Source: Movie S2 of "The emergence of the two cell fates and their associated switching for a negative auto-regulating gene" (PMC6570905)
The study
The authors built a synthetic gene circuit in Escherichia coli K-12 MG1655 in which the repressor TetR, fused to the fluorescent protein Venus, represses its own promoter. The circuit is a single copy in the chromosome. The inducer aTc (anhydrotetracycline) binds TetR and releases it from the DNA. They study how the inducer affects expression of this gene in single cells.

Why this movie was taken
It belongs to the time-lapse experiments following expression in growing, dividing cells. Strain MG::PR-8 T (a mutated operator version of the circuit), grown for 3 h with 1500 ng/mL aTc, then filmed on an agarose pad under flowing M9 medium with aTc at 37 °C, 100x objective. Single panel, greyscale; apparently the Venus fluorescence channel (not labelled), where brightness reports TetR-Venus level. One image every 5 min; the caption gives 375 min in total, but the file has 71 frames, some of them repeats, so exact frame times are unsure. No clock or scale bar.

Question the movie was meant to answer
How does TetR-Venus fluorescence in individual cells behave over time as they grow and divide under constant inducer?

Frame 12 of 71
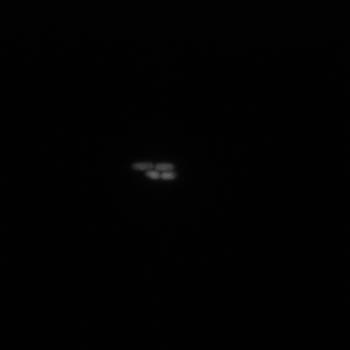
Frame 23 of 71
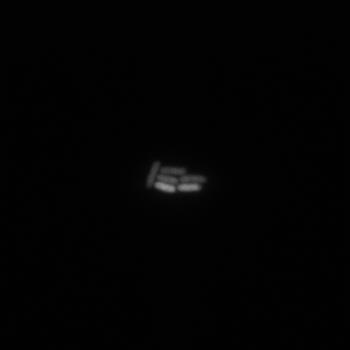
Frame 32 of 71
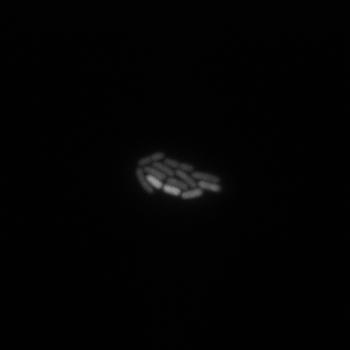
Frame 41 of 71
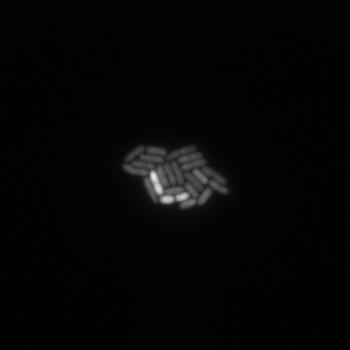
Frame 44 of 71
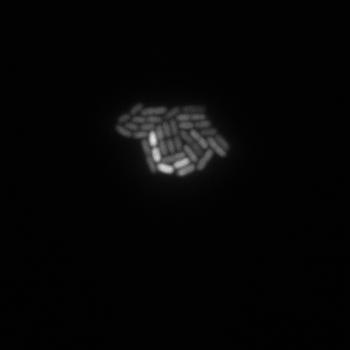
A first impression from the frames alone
High expression runs in one founder's family and comes back after nearly disappearing. In the frames, the two founders start with similar TetR-Venus, but up to about frame 60 essentially all strongly bright cells can be followed to the lower founder. Its right-hand branch falls close to the faint level around frames 37-44. Several of its members, separated on the right flank and lower edge, then rise again between frames 45 and 60, while most upper-lineage cells stay faint. Venus concentration therefore does not fully describe what is inherited. Inference: cells may pass on a propensity not visible as total TetR-Venus, such as aTc uptake or efflux, the ratio of free to aTc-bound repressor, or growth state. Independent bursts in one branch remain possible.

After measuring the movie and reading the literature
Brighter bacterial family is the slower-growing one
In this one colony nearly all the brightest cells descend from one of the two starting bacteria, and that family also grows more slowly; the claimed near-disappearance of its signal was only a shallow dip, and whether slow growth causes the brightness or the reverse is untested.

What cannot be decided comes first. The reader's claim that cells inherit a propensity beyond their visible Venus needs many colonies and equally bright cells from never-bright branches. Here only three upper-founder cells match four R cells with one shared ancestor. The three fell, but after halo correction only one R cell clearly rose. That test is inconclusive.

What is seen: two bacteria start with nearly equal TetR-Venus. I followed four families from frame 12, two per founder, with clean overlays. In 20 of 20 even frames from 24 to 62, no upper-founder cell is among the brightest tenth. The bright right flank belongs to the lower founder, beside fainter upper-founder cells. The ancestry claim stands for this colony.

The near-disappearance does not. The right branch dips from 88 to about 78 grey levels and returns to 113-117, while upper families rise towards it, partly through glow. After halo subtraction, four of four sub-branches stay above the upper-family averages. By frame 60 only one is still climbing.

One state that does differ between families is growth. Both lower families grow more slowly than both upper ones, 1.01 and 1.06 against 1.29 and 1.28 doublings per hour, and at half their rate in frames 12-24 (5 min per frame assumed). Through frame 24 the founder families hold equal total fluorescence, while the lower one shrinks from 0.90 to 0.50 of the other's area. Within families, cells that grow faster lose relative brightness, in this movie (rho -0.31, 140 cell-windows) and in Movie S1 (-0.47, 138), and the link survives measuring the two quantities on separate frames.

Several results go against growth as the cause. Growth in the first half of a window does not predict later brightening in either movie; in Movie S1 brightening precedes slower growth, which suits burden. An earlier test in 16 upper cells found nothing. A 1.24-fold growth difference is too small for the chain's two-fold excess. Movie S1 shows no founder-wide bright family, and its inverse family ranking is exact only in its last third. A mutant founder cannot be excluded.

The paper already reports states persisting in progeny, slow switching and a high-low-high trace (Fig. 4); Fig. S8 could not be opened. It calls growth comparable in both states. Sub-lineage memory at steady inducer is known for the mar promoter (PMC10359894). What is left is the growth association: a new case of a known kind, direction unknown.

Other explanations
1. Two-state switching with inherited stable protein, no hidden variable (about 0.25 as sole cause). FOR: HMM residence 92-103 min (high) and 151-182 min (low), and a published high-low-high trace; R never reached the faint family level. AGAINST: does not predict a growth gap.
2. Burden or aTc toxicity, bright cells slowing (about 0.35 as contributor). FOR: brightening preceded slower growth in S1; brighter cells within R and within one S1 family grew slower (-0.52, p 0.016; -0.44, p 0.004). AGAINST: a small growth gap precedes the brightness gap between founders; pooled in S2, starting brightness did not predict growth within families (-0.07, p 0.23); C and R grow alike despite different brightness.
3. Hidden propensity: aTc uptake or efflux, free/bound repressor (about 0.15). FOR: 3 of 3 matched upper cells fell (0.53-0.95) by frame 58; the four R cells went 1.55, 0.97, 1.00, 0.96, i.e. only 1 of 4 truly rose after halo correction. AGAINST: n of 3 against 4, one R ancestor.
4. Mutation or damage in the lower founder (about 0.1): fits a lasting deficit; untestable here.
5. Artefact (about 0.05 for the family pattern): stage jumps, focus changes and halo exist, and segmentation could couple area with brightness, but even/odd frames and smooth-growth filters keep the link. No pixel reached 255. Linearity of the AVI greys is assumed.

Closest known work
PMC6570905 (source, opened): same movie; inherited high and low states and switching; differs in calling growth comparable and in no founder-family analysis. Nearest other paper opened: PMC10359894 (Guet et al. 2023, passages): E. coli linear micro-colonies at steady inducer; sub-lineages share mar promoter activity for several generations, read as inducible memory; it corrects activity for dilution and warns that reporter dilution obscures dynamics. Differs: mar promoter on a plasmid; no family growth comparison in the passages read. PMC4177670 (abstract excerpt): memory through inherited stable lac proteins, fluctuating sugars. PMC7018508 (abstract only): hidden memory of growth and cycle speed, mammalian cells. Left as new: the family growth difference and the within-family growth-brightness link in this TetR circuit, 2 movies.

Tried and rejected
Flank cells from the upper founder: rejected by tracking. Position or illumination for the flank: fainter upper cells touch the bright cells. Saturation: maximum 253. Near-extinction of R: rejected after halo correction. Growth leading brightness: tested, not supported. Matched-brightness memory test: underpowered, with missing values from oversegmentation; at the other starting frames only 1, 0 and 0 matched cells. First rigid registration wrong, replaced. First per-cell correlation crashed, rerun.

